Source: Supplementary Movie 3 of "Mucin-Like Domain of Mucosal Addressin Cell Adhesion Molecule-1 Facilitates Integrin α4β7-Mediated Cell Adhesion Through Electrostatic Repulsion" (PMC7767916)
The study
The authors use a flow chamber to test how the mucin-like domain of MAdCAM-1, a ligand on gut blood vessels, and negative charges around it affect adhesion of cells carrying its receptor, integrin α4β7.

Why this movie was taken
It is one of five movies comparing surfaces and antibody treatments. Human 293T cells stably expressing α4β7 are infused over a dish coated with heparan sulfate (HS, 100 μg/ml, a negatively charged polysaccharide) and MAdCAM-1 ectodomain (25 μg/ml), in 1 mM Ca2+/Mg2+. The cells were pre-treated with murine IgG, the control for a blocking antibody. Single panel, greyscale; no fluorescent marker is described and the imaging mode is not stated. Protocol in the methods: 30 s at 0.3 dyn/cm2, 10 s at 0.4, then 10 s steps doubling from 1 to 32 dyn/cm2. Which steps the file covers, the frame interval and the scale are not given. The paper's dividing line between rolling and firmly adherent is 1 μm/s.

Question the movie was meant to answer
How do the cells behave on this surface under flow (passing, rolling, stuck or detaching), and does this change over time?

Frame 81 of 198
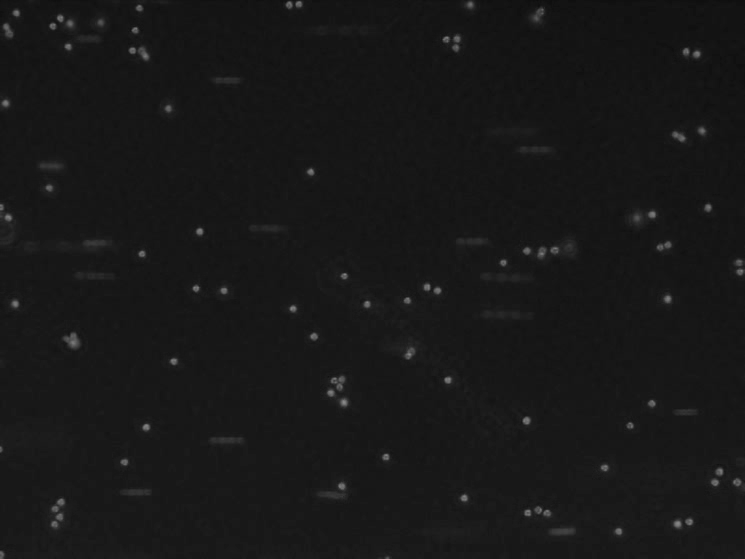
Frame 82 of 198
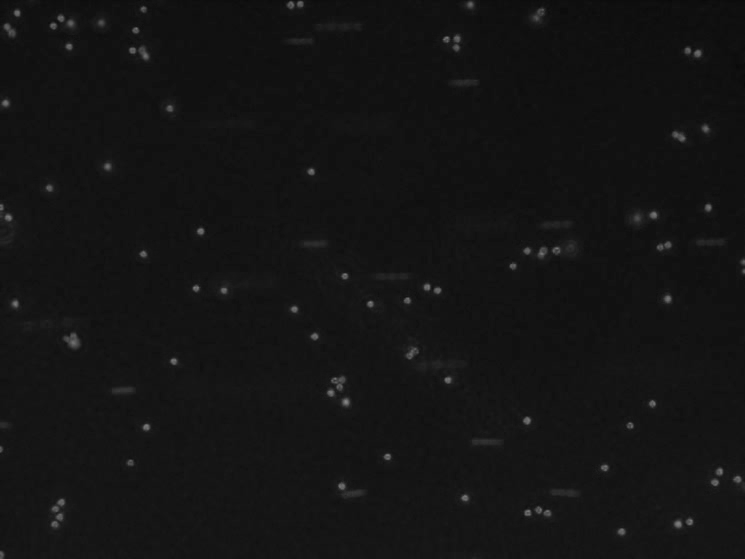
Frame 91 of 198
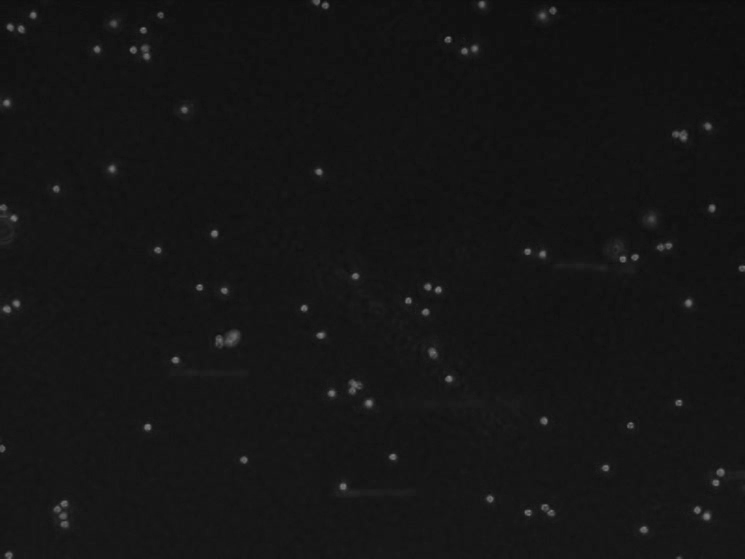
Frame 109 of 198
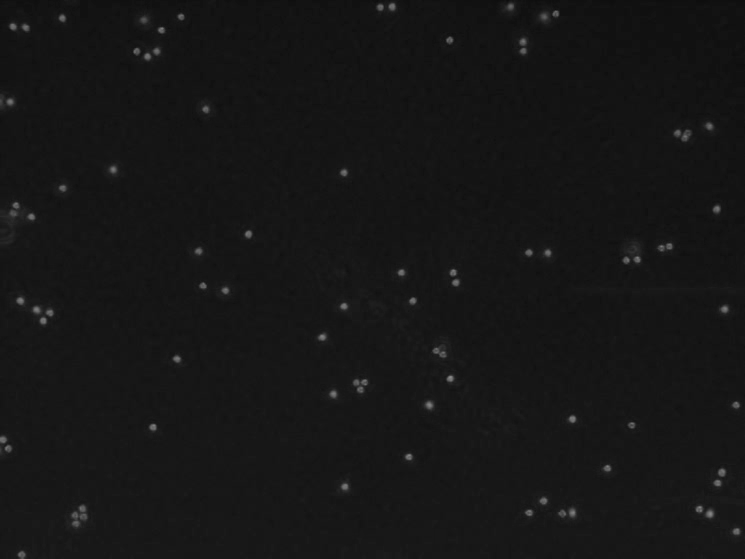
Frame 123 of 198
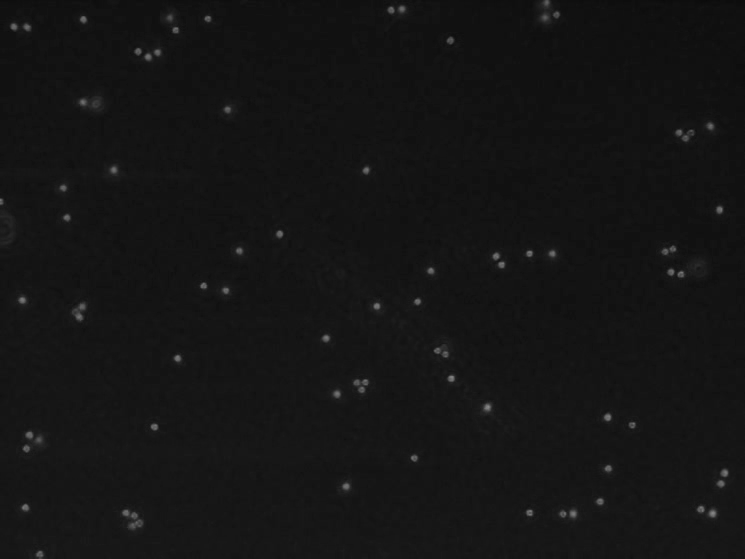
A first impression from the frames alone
Some rollers barely speed up as shear rises ten- to sixteen-fold. Positions read by eye from the contact sheets give near-constant speeds. The first cell goes from about 0.3 to 0.7 diameter per frame while inferred shear rises from 0.4 to 4 dyn/cm2. The second goes from about 0.2 to 0.5 between 1 and 16. The third stays near 0.5-0.9 from 8 through the last step with no clear upward trend. A fixed set of bonds should slip much faster under such loads, so these cells must gain bonds, contact area or bond lifetime as force rises. Selectin-mediated rolling is known for this kind of automatic braking. Here α4β7-MAdCAM-1 on a non-leukocyte, without leukocyte microvilli, seems to do something similar. The notes treat rolling as steadily weakening and miss this subset. Choosing survivors biases the sample, but each comparison is within one cell.

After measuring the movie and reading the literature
Some rolling cells resist speeding up under flow
In one movie, 10 of 11 cells that kept rolling on a gut-vessel adhesion protein sped up less than in proportion to the programmed rise in flow force, while most neighbours stayed stuck and then broke into fast rolling; why is untested.

The question is whether some cells rolling on HS plus MAdCAM-1 resist speeding up as flow pulls harder. Two things could not be settled: actual wall shear from 2 dyn/cm2 up is inferred from timing, and 18 of 29 cells rolling at 1 dyn/cm2 were lost mid-field before the 8 window.

Cells lurch forward every 20 frames from frame 82, clearest in Movie 2, matching the 10 s steps of the methods. Of the three cells the first reader named, two were identified: the soft-edged one sped up 1.9-fold for ten-fold shear, and the late entrant ran at 3.95, 5.73 and 3.97 px/frame at 8, 16 and 32.

Of 44 cells, 11 rolled through every measured 1-8 window, and 10 of those 11 sped up less than in proportion, median exponent 0.40. Choosing rollers at one shear and fitting the others gave 0.40-0.60. A split-half test gave about 1.4-fold per doubling from 1 to 8 (n=15-23), but 1.9-fold in the mean from 8 to 16 (n=24), so the effect fades at the top. Synthetic proportional cells were recovered correctly.

It is a minority behaviour. Cells stuck at 1 and 2 went from a median of 0.12 to 4.16 px/frame between 4 and 16. In Movie 2 only 3 of 49 cells rolled throughout, all sublinear, and its stuck cells mostly stayed stuck. The HS-only and blocked movies have no persistent bound cells to test.

The cause is untested. Load sharing over more bonds or contact fits best, helped by pauses that fade while moving speed rises slowly. Slowing within steps is clearest in near-stuck cells and uneven in rollers, so it adds little. Survivor loss is a serious rival, although lost rollers had similar exponents while visible. Catch bonds are unlikely, the reported optimum being near 0.3 dyn/cm2. At the 32 step most paired main-movie cells slowed and nearly all then vanished in two frames, so that step is not used.

The source plots the population version to 4 dyn/cm2 (Fig 1D) without single-cell speeds. The nearest paper opened, PMC10670920, shows flow-stabilised α4β7-MAdCAM-1 rolling in lymphoid cells at 0.1-0.6 dyn/cm2. What remains is a single-cell, higher-shear, non-leukocyte case of known behaviour: real, modest and expected. A pressure log and fixed or actin-inhibited cells would test the mechanism.

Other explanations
1. Survivor selection, about 0.22 as whole explanation: 18 of 29 rollers at 1 and 18 of 31 at 2 were lost mid-field before 8. Against: lost rollers, up to their last measured window, had similar exponents (0.45, n=9; 0.38, n=6) to those reaching 8 (0.36, n=8; 0.42, n=13), and split-half selection does not remove the effect. Cells lost before a second window stay unmeasured.
2. True shear below programme, about 0.15: only 0.4 to 1 has a flow check, by eye. At the 32 step 84% of 19 paired main-movie cells rolled slower than at 16 (medians 4.10 to 2.36 px/frame) after a 15 px jump, then counts fell from 20 to 4 in frames 188-190; Movie 2 does not slow consistently (48%, n=33). Against: stuck cells accelerate strongly at 4-16 in the same frames.
3. Catch bonds, about 0.05: published optimum for this pair near 0.3 dyn/cm2, shorter lifetimes above.
4. Tracking or display artefact, about 0.03: synthetic proportional cells recovered.
Cell flattening or tether extrusion cannot be separated from bond gain.

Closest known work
Nearest opened: PMC10670920, RPMI 8226 lymphoid cells on MAdCAM-1; mean rolling velocity falls then rises around 0.3 dyn/cm2, attributed to catch bonds. Same receptor pair and flow-stabilised rolling. What is left as new here: speeds of the same cell across a ramp, in 293T cells, at 0.4-8 dyn/cm2.
PMC7767916 (source, opened): same cells; population means to 4 dyn/cm2.
PMC4928115 (opened): neutrophils on P-selectin at high shear with tethers and slings; different molecule and cell.
PMC13115945 (opened): melanoma cells roll on VCAM-1 through α4β1; no velocity-shear curve in the passages read.
PMC7013535 (abstract only): model of catch-bond adhesion in shear flow.
Could not be opened, so leads from memory only: Ramachandran 2004 on tethers stabilising rolling; Chen & Springer 1999 on automatic braking. de Chateau 2001, cited by the source, not read.

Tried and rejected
First tracker (9 px limit) broke tracks at shear steps; relinked with larger jumps allowed there. Automatic streak length as a shear meter: contaminated by bound-cell halos, not used. 32 dyn/cm2 left out of exponent fits. Within-step slowing as evidence for bond gain in rollers: downgraded, because it is clearest in near-stuck cells. A claim of two classes converging in both movies: rejected, since in Movie 2 the stuck cells (n=33) stay near 0.06 px/frame at 16.

